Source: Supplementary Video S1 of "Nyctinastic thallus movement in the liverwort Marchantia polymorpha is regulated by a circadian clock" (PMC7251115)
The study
The authors film gemmalings (young plantlets produced asexually) from the side, follow the vertical position of the apex region of the thallus lobes, and test what putative circadian clock genes and the hormone auxin do in their growth and movement.

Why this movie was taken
It is the basic description of an untreated wild-type gemmaling; the accession is not stated for the movie. It is a single-panel colour time-lapse with no fluorescent marker: the plant is green, on pale solid Gamborg's B5 medium. Plates stood in a growth cabinet so that each plantlet was imaged from the side. Plants were entrained for three to five days in 12 h light, 12 h dark; the methods say imaging was then done in constant conditions, but the lighting during this particular movie is not stated explicitly. One frame per hour, 96 frames, 96 h in total. No clock or scale bar is described.

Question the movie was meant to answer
How do the size, shape and position of the thallus lobes change, if at all, over four days of filming?

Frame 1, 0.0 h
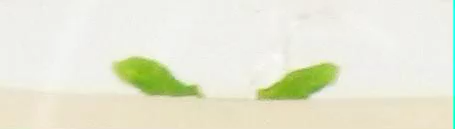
A Marchantia gemmaling grows from two opposite notches, each holding an apical cell and its dividing neighbours. The cells they leave behind expand and differentiate into a flat thallus, with photosynthetic tissue above and anchoring rhizoids below. Because nothing in this plant has a joint or pulvinus, a lobe can probably only change its tilt if cells on its upper and lower sides elongate, or swell, by different amounts. In many flowering plants, the clock and auxin time such differences, producing daily leaf movements. The experiment asks whether lobes of this liverwort, which has related clock genes and auxin signalling, also move as they grow, and the side view turns that into a height of the apex region.

At the start, two lobes point away from each other, each resting on the medium near its narrow inner end and lifting its broader outer end clear of it. The lower side may have outgrown the upper somewhere along each lobe, or the plantlet may simply have settled on the medium at this angle. The outer tip of one is paler, which fits young apical tissue with less chlorophyll, though a thin, blurred edge would look similar. No tissue is visible bridging the two bases, so whether they belong to one plantlet is an inference. A single frame cannot show whether this tilt is steady or one phase of a movement.

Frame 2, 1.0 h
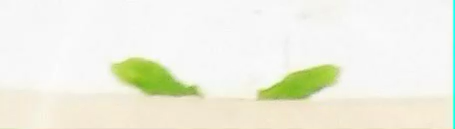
Both lobes sink very slightly in this hour, by roughly one per cent of their length, while the medium keeps its height. Their bases still rest on the medium and their outer ends are still raised. The frame brightens as a whole, which trims the lobes' blurred outlines, but neither lobe's underside rises as trimming alone would make it, so a small real downward tilt is likely. The upper side probably gains a little over the lower, by expansion or by turgor. So small a step is unsurprising, because walls that yield slowly and irreversibly as cells expand should change a lobe's outline little in one hour. Whether it begins a swing or is only settling cannot be told from one interval, and a daily rhythm would need many hours to show.

The paler green is not evidence of chlorophyll loss, since the background and medium brightened too.

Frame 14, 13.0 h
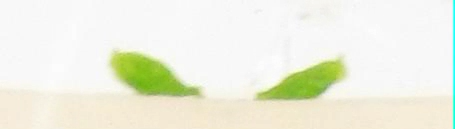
Both lobes swing down and then up, so the starting tilt was one phase of a movement, and the slight lowering at 1.0 h was part of the descent. The outer ends sink and reach outward until about 5 h, turn by about 7 h, then climb past their starting height by 13 h, when the left lobe is levelling off and the right one is still rising slowly. The bases and medium stay put, so the lobes themselves bend rather than the plantlet resettling.

Expansion probably favoured the upper side first, then the lower. Reversible turgor changes could contribute, but both tips end farther from their bases than at the start, which suggests some irreversible growth too. The pale ends now carry a small upturned point, perhaps young tissue beside the notch curling upward.

The near synchrony suggests a shared timing signal. A clock, a light change or a common environmental cue would all fit, and a single reversal cannot establish a period.

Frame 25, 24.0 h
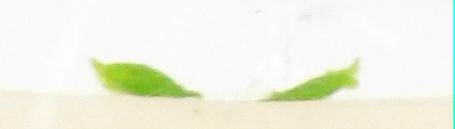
The lobes reach the top of their upswing and bend down again. Both are highest near 15 h, sink clearly from 18 h and are still sinking at 24 h, so expansion or turgor probably again favours the upper side. The first low point was near 5 to 6 h and the second is not yet reached. Any cycle is therefore long enough to be daily, but its period and driver remain open.

The innermost part of the right lobe also sinks until it lies flat on the medium by about 24 h, perhaps because this older tissue is pressed or anchored down. The right lobe's visible area falls by about 30% from its peak near 15 h while its tip moves outward, so its slimmer profile probably comes from lying more edge-on.

Each tip also lies farther from its base in a straight line, which fits continued growth, although straightening a curved lobe would lengthen that distance too. The upturned points lengthen as the bodies sink, and the right end now looks forked, perhaps the two flanks of the apical notch, or one flank and the lobe margin. This upward growth would partly mask the descent in tip height.

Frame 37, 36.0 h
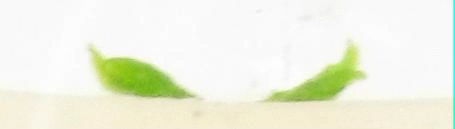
The lobes complete their second descent and swing up again, so the movement repeats. Their bodies are lowest near 28 h, about 22 to 23 h after the first low point. That is close to a day, though one interval sampled this coarsely cannot fix a period or separate a free-running clock from a daily cue. Expansion or turgor probably shifts back toward the lower side. The rise starts slowly, is clear by 32 h and is still under way at 36 h, with both lobes nearly in step. The innermost part of the right lobe stays flat on the medium while the rest lifts, so bending now begins farther out.

The tips also curl up and inward, so bending is strong near the apex. The right upper point starts rising by 28 h, before its lobe body does, and the fork widens, consistent with the notch flanks growing or curling apart.

The left tip comes slightly closer to its base as it curls up, so the distance between them reflects curvature as well as growth.

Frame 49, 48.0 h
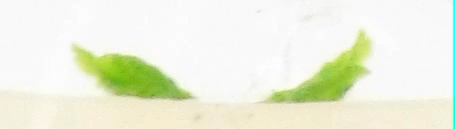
The lobes complete their second upswing and begin a third descent. Their bodies rise until about 42 to 43 h, then the left body and the right fork's lower point sink as both tips swing outward, probably because upper-side expansion or turgor gains again. This outward turn is strongest in the pale apical tissue: the left tip leans out clearly by 44 h while its body has barely dropped, so young cells near the notch probably bend most readily.

The highest positions come roughly 27 to 28 h after the first, against 22 to 23 h between low points. The two average about a day, but the mismatch shows how growth and changing shape blur the timing, and a clock and a daily cue remain unseparated.

The right upper point stays high instead of falling, as expected if its growth offsets the descent. Both pale points look longer and broader than at 36 h, suggesting growth, although uncurling or turning toward the camera would also enlarge them.

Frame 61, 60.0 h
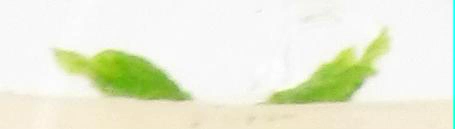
The lobes reach a third low point and begin to rise again, so the movement has now repeated through several swings. The left body is lowest near 52 to 54 h and its pale tip near 54 h. Both are climbing by 58 h, when the right upper point is also rising. That low point comes about 24 to 26 h after the last, again close to a day, and still does not separate a clock from a daily cue. Expansion or turgor probably shifts back to the lower side.

The pale tips swing outward far more than the bodies sink, which supports young tissue bending most readily. They stay extended as the bodies lift, so growth has probably lengthened them.

On the right lobe, the outer pale point leans away from a second pale flap, which is distinct by about 53 h and rising by 60 h. These two could be the flanks of the notch, or of a dividing apex, and the fork's darker lower point may then be lobe margin. In other gemmae, each notch first bifurcates after about 6.6 days of growth on average (PMC5226888), so a division is plausible if this plantlet is nearly that old, but the apex itself is not visible.

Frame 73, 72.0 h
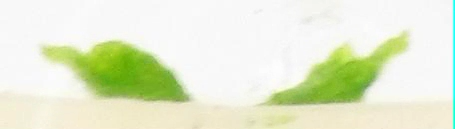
The lobes finish their third upswing, and the young tips swing out and down while the older bodies only level off. The pale tips climb until about 65 to 67 h, hover until about 69 h, then fall fastest from 70 to 72 h. The right body is highest near 68 h and the left levels at about 69 to 71 h, so base and apex turn within a few hours of each other. Any lead of the tip is small, and growth of the body could delay its apparent peak. The larger difference is in amount: by 72 h each tip has dropped several times farther than its body. Upper-side expansion or turgor probably gains along the lobe, but with most effect near the apex.

The peak comes roughly a day after the previous high, so the rhythm persists, but a clock and a daily cue remain unseparated.

Both bodies look deeper, each lobe's visible area grows by roughly 30%, and the right tip ends farther from its base, consistent with continued growth, though uncurling and changed viewing angle contribute. The right lobe's darker point merges into a smooth outline by 68 h, favouring a lobe margin that curls or turns over a notch flank.

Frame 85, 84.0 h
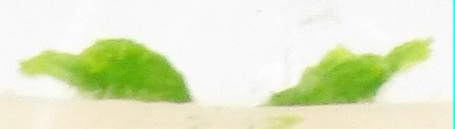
The young tips complete a fourth descent and begin to turn upward, while the older bodies take only a small part. Both pale tips drop fastest until about 76 h, then slow. The right one bottoms out near 79 to 81 h and the left near 81 to 82 h, and both are rising by 84 h. That is roughly 25 to 29 h after the last low point, so the daily-scale rhythm continues, with its driver still unresolved.

The bodies dip too, but only slightly. The left sinks about a tenth as far as its tip, until about 76 h, and the right about a fifth as far, until about 78 h, and both then rise. Continuing growth may mask the descent, contact with the medium may block it, or maturing cells may have become less extensible.

Fine pale strands appear between the left lobe's outer underside and the medium by about 81 h and are clearer by 84 h. They are probably rhizoids, single cells that grow from the lower surface and could anchor the body, although individual cells cannot be resolved.

The right tip keeps moving away from its base even as it rises, and its pale tissue broadens. This supports irreversible growth beneath the oscillation, although unfolding could contribute.

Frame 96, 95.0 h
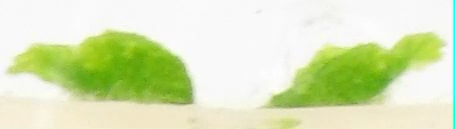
The lobes complete a fourth upswing, and their young tips begin to turn down again as the movie ends. The right tip climbs until about 90 to 91 h, with its upper edge holding until 93 h, then swings outward and down by 95 h. The left tip rises less, also until about 90 to 91 h, then droops. Upper-side expansion or turgor probably regains the lead near the apex. These highs come roughly 22 to 26 h after the last, so the daily-scale rhythm persists through four days, although the movie cannot separate a clock from a daily cue.

Both bodies rise through most of the interval and level only from about 93 h, and the left one also bulges at its inner flank. This continuing enlargement makes growth masking the descent likelier than the loss of extensibility I suggested at 84.0 h. The pale strands beneath the left lobe grow longer and more distinct, as expected if rhizoids are attaching the body to the medium. Both tips end farther from their bases with broader pale tissue, consistent with irreversible growth carrying a repeated bend, though unfolding adds to the apparent size.

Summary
Marchantia lobes grow from apical notches. Without a joint, they probably tilt when cells on their upper and lower sides elongate or swell unequally. Here the two lobes repeatedly bent down and up, nearly in step, while enlarging. Low points came near 5–6, 28, 52–54 and 76–82 h, and high points near 15, 42–46, 65–71 and 90–93 h, so the cycle averaged roughly 24–26 h. The first swings carried most of each lobe. From about 24 h the innermost part of the right lobe lay flat on the medium, from about 44 h the pale, probably young, tips moved most, and by 76–84 h the bodies dipped only slightly with them.

Irreversible growth probably carried this oscillation outward: each lobe's horizontal reach roughly doubled and its visible area grew about fourfold by 95 h, its body deepened and its pale tip lengthened and broadened, although uncurling contributed. Probable rhizoids appeared beneath the left lobe from about 81 h. The near synchrony suggests shared timing. In other work, auxin levels in wild-type gemmalings oscillate in constant light (PMC9202859), so auxin is a candidate link between a clock and unequal expansion. This movie cannot tell a clock from a daily environmental cue, or growth from reversible turgor, and tests neither clock genes nor auxin. The study's mock-treated control plantlet also swings repeatedly, and its two lobes are visibly joined, which supports reading the two lobes here as one plantlet.

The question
The lobes grow larger, change from simple ovals into deep bodies with extended pale tips, and swing up and down about once a day. The movie answers this descriptive question clearly for relative size, outline and the recurrence of movement. Frames at 0, 48, 72 and 95 h show enlargement and shape change; the sequences through 5–15, 28–43, 53–68 and 79–91 h show the swings, which the four frames above alone would not. It answers only partly for amount and period: there is no scale bar, the view is from one side, and the feature best followed shifts from lobe body to tip. The cause of the rhythm is not answered.

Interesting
1. The moving region shifted toward the apex: the right lobe's innermost part stopped lifting after about 24 h, and by 70–80 h each tip dropped five to ten times as far as its body. Bending may start in young tissue, or responsiveness may fall with age. I am fairly sure of the difference in amount; a lead in timing is at most a few hours and uncertain. Tracking surface marks along lobes, with plasmolysis to separate turgor from growth, would test this.

2. The bodies sank less with each cycle, and by the fourth descent dipped only slightly. Continuing enlargement, contact with the medium, anchoring by rhizoids or loss of extensibility could explain it; I favour enlargement, with moderate confidence. Lobes held clear of the medium and cell-expansion maps would discriminate.

3. The right lobe formed a second pale flap, distinct by about 53 h. It could be a notch flank or part of a dividing apex; my confidence is low. Top-view imaging with an apical-cell reporter would show whether the apex divided, and whether division alters the movement.

